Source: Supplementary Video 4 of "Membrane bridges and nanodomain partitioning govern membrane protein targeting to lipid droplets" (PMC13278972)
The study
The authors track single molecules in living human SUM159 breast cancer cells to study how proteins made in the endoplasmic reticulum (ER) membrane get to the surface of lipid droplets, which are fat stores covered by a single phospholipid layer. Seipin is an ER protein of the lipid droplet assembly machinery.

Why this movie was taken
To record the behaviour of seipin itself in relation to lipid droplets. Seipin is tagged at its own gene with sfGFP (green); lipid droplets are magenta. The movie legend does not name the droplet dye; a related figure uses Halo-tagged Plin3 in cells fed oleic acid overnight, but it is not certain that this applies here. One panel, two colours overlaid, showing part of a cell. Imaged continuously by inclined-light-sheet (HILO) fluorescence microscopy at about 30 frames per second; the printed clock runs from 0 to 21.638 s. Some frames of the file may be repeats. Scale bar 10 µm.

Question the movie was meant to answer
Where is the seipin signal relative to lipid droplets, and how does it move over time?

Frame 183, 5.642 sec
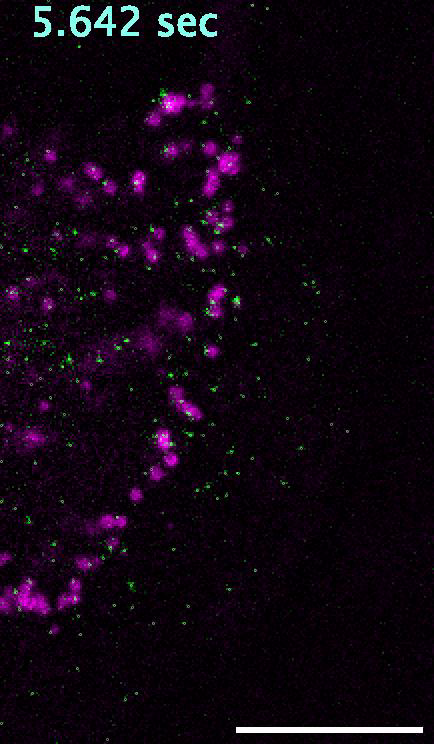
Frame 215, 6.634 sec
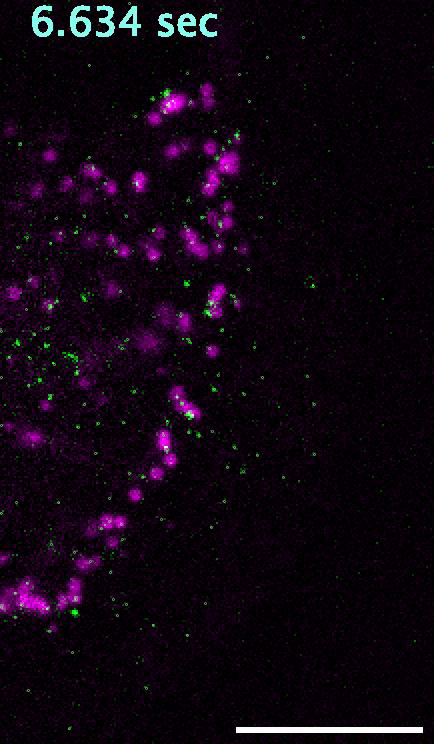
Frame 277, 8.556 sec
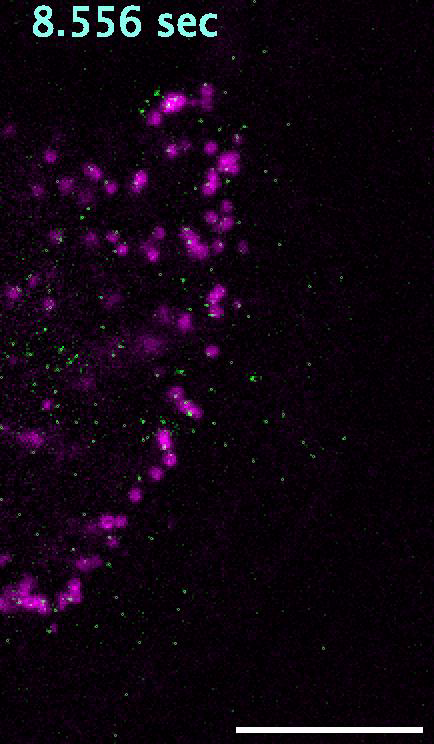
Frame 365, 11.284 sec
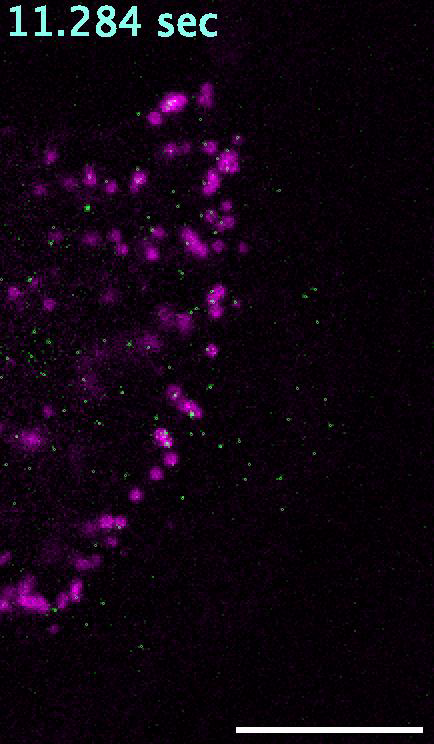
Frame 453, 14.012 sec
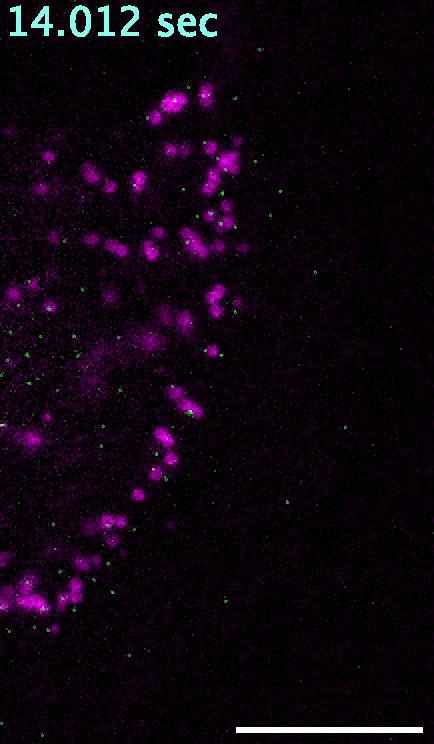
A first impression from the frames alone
The longest-held 'droplet-free' seipin focus may sit beside a droplet that went out of focus. Seen: in roughly the first 8-9 s a dim droplet is intermittently visible within about half a micrometre of where this focus later stays. The droplet becomes very faint by about 9-10 s, while compact seipin remains nearby at 10.5-11.7 s. The notes read this as seipin confined in ER with no droplet. Inference: the droplet probably moved out of the thin illuminated layer while its seipin contact stayed detectable. Alternatively, seipin stays at the site after the droplet moves away. Either changes one of the main examples of held seipin without a droplet.

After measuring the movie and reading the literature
Fading droplet near a late-arriving seipin spot
In one example in one cell, a fat droplet near a long-held seipin spot faded in place, probably by sinking out of the lit layer, and the spot became persistent only after that fading began and stayed a little too far from the droplet for contact to be shown.

Two limits first: this is one droplet and one seipin site in one cell, and there are no depth data, so sinking and contact cannot be tested directly. A direct check for blurring came out mixed.

Seipin is an ER protein that marks bridges to lipid droplets. The first reader suspected that a long-held 'droplet-free' seipin spot sat beside a droplet that had gone out of focus.

The droplet is real and at first obvious. Its peak falls from 117 to about 30 grey levels at a fixed position, while a control neighbour stays at 103-111 and the median droplet keeps 92%. A faint blur remains to the end. The outer tail of its profile grows, from 0.09 to 0.19-0.25 of peak, but its half-width shows no clear trend (about 670-800 nm throughout) and about half its fitted signal is lost. Leaving the inclined light sheet is the likeliest cause, about 75%; real loss of label is not excluded. Six other droplets of 67 also changed strongly, but I could not show that they blurred.

The seipin half is weaker. The site is occupied in 90-92% of frames from about 6.7 to 12.4 s, more than 97-99% of random interior sites. Before that it is no more occupied than random sites, including while the droplet was sharp. Early crowding means a brief contact could have been missed. Two spots are often present until about 10 s, so this is site occupancy, not one followed complex. The distance to the droplet centre falls from 0.80 to 0.58 µm (0.84 to 0.64 after colour correction), whereas seipin around bright droplets is at background by about 0.5 µm.

Against my reading, the spot tightens in its last 1.6 s; only 4 of 106 off-droplet tracks are that confined, against 27 of 82 near bright droplets. A far-side contact could also enter focus as a droplet sinks. Late capture or tethering therefore remains possible. But 12 of 106 off-droplet tracks last at least 3.5 s with no droplet within 0.7 µm, and 29% of random points lie within 0.6 µm of a droplet.

The paper's Extended Data Fig. 8f appears to show this cell flipped, with the masks of this droplet and focus abutting, without time. Methods presume such hotspots LD-associated. Seipin slowing at droplets is known (PMC5035145).

Verdict: most likely an ordinary imaging-depth effect. This one spot should be called neither droplet-free nor droplet-bound. Two-plane imaging would decide.

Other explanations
1) A lasting contact is seen while its droplet sinks (first reader's preference), about 22%. For: proximity, late confinement, possible entry of a far-side contact into focus. Against: 0.55-0.84 µm spacing; early wandering; no focus above random occupancy earlier.
2) Seipin stays after the droplet moves sideways, about 3%. Against: centre fixed.
3) Mobile seipin captured late by the droplet, about 13%. For: distance and spread fall. Against: one event, two spots before 10 s, then signal loss.
4) Seipin lingering in ER with no droplet contact, about 60%. For: 12 of 106 off-droplet tracks last at least 3.5 s with no detected droplet, even dim, within 0.7 µm. Against: site confinement at the end is unusual for off-droplet tracks.
5) For the fading: real loss of droplet dye or coat rather than depth change, about 20%. For: no clear core widening, signal halved. Against: stable neighbour, growing tail.
6) Chance closeness: 29% of random interior points lie within 0.6 µm of a detected droplet, so closeness alone is weak.

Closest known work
Nearest opened: PMC5035145 (Wang et al. 2016). Same: endogenous GFP-seipin foci move in the ER and LD-associated foci are slower (0.52 vs 0.89 µm/s, S2 cells). Differs: fly cells, slower imaging, no fading droplet. Left as new: only that this one droplet fades beside this one focus, a caution rather than biology.
PMC13278972 (opened; source): same cell apparently plotted as time-projected masks.
PMC7857593 (opened): nothing relevant in the passages returned.
PMC9935593 and PMC7615794 (not opened): reviews, from listings only.
Six searches of titles and abstracts found no paper on misassigning droplet-free seipin through focus loss.

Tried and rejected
Lateral droplet motion (centre fixed). Bleaching or global drift (control and median droplet stable). Magenta at the focus as droplet evidence (leak). Colour misregistration as cause of the gap (correction enlarges it). Withdrawn from my first draft: neighbours (67,184) and (46,405) as replicates of dimming with widening. They do fade, but the widths are unreliable: the fit hit its bounds, spread ratios were taken near background and the profile went negative. They also give no contact test: (67,184) had almost no seipin and the seipin track near (46,405) ended at frame 283, before that droplet faded. Low-threshold detections before 6 s were noise-dominated. One analysis gave no output and was rerun.

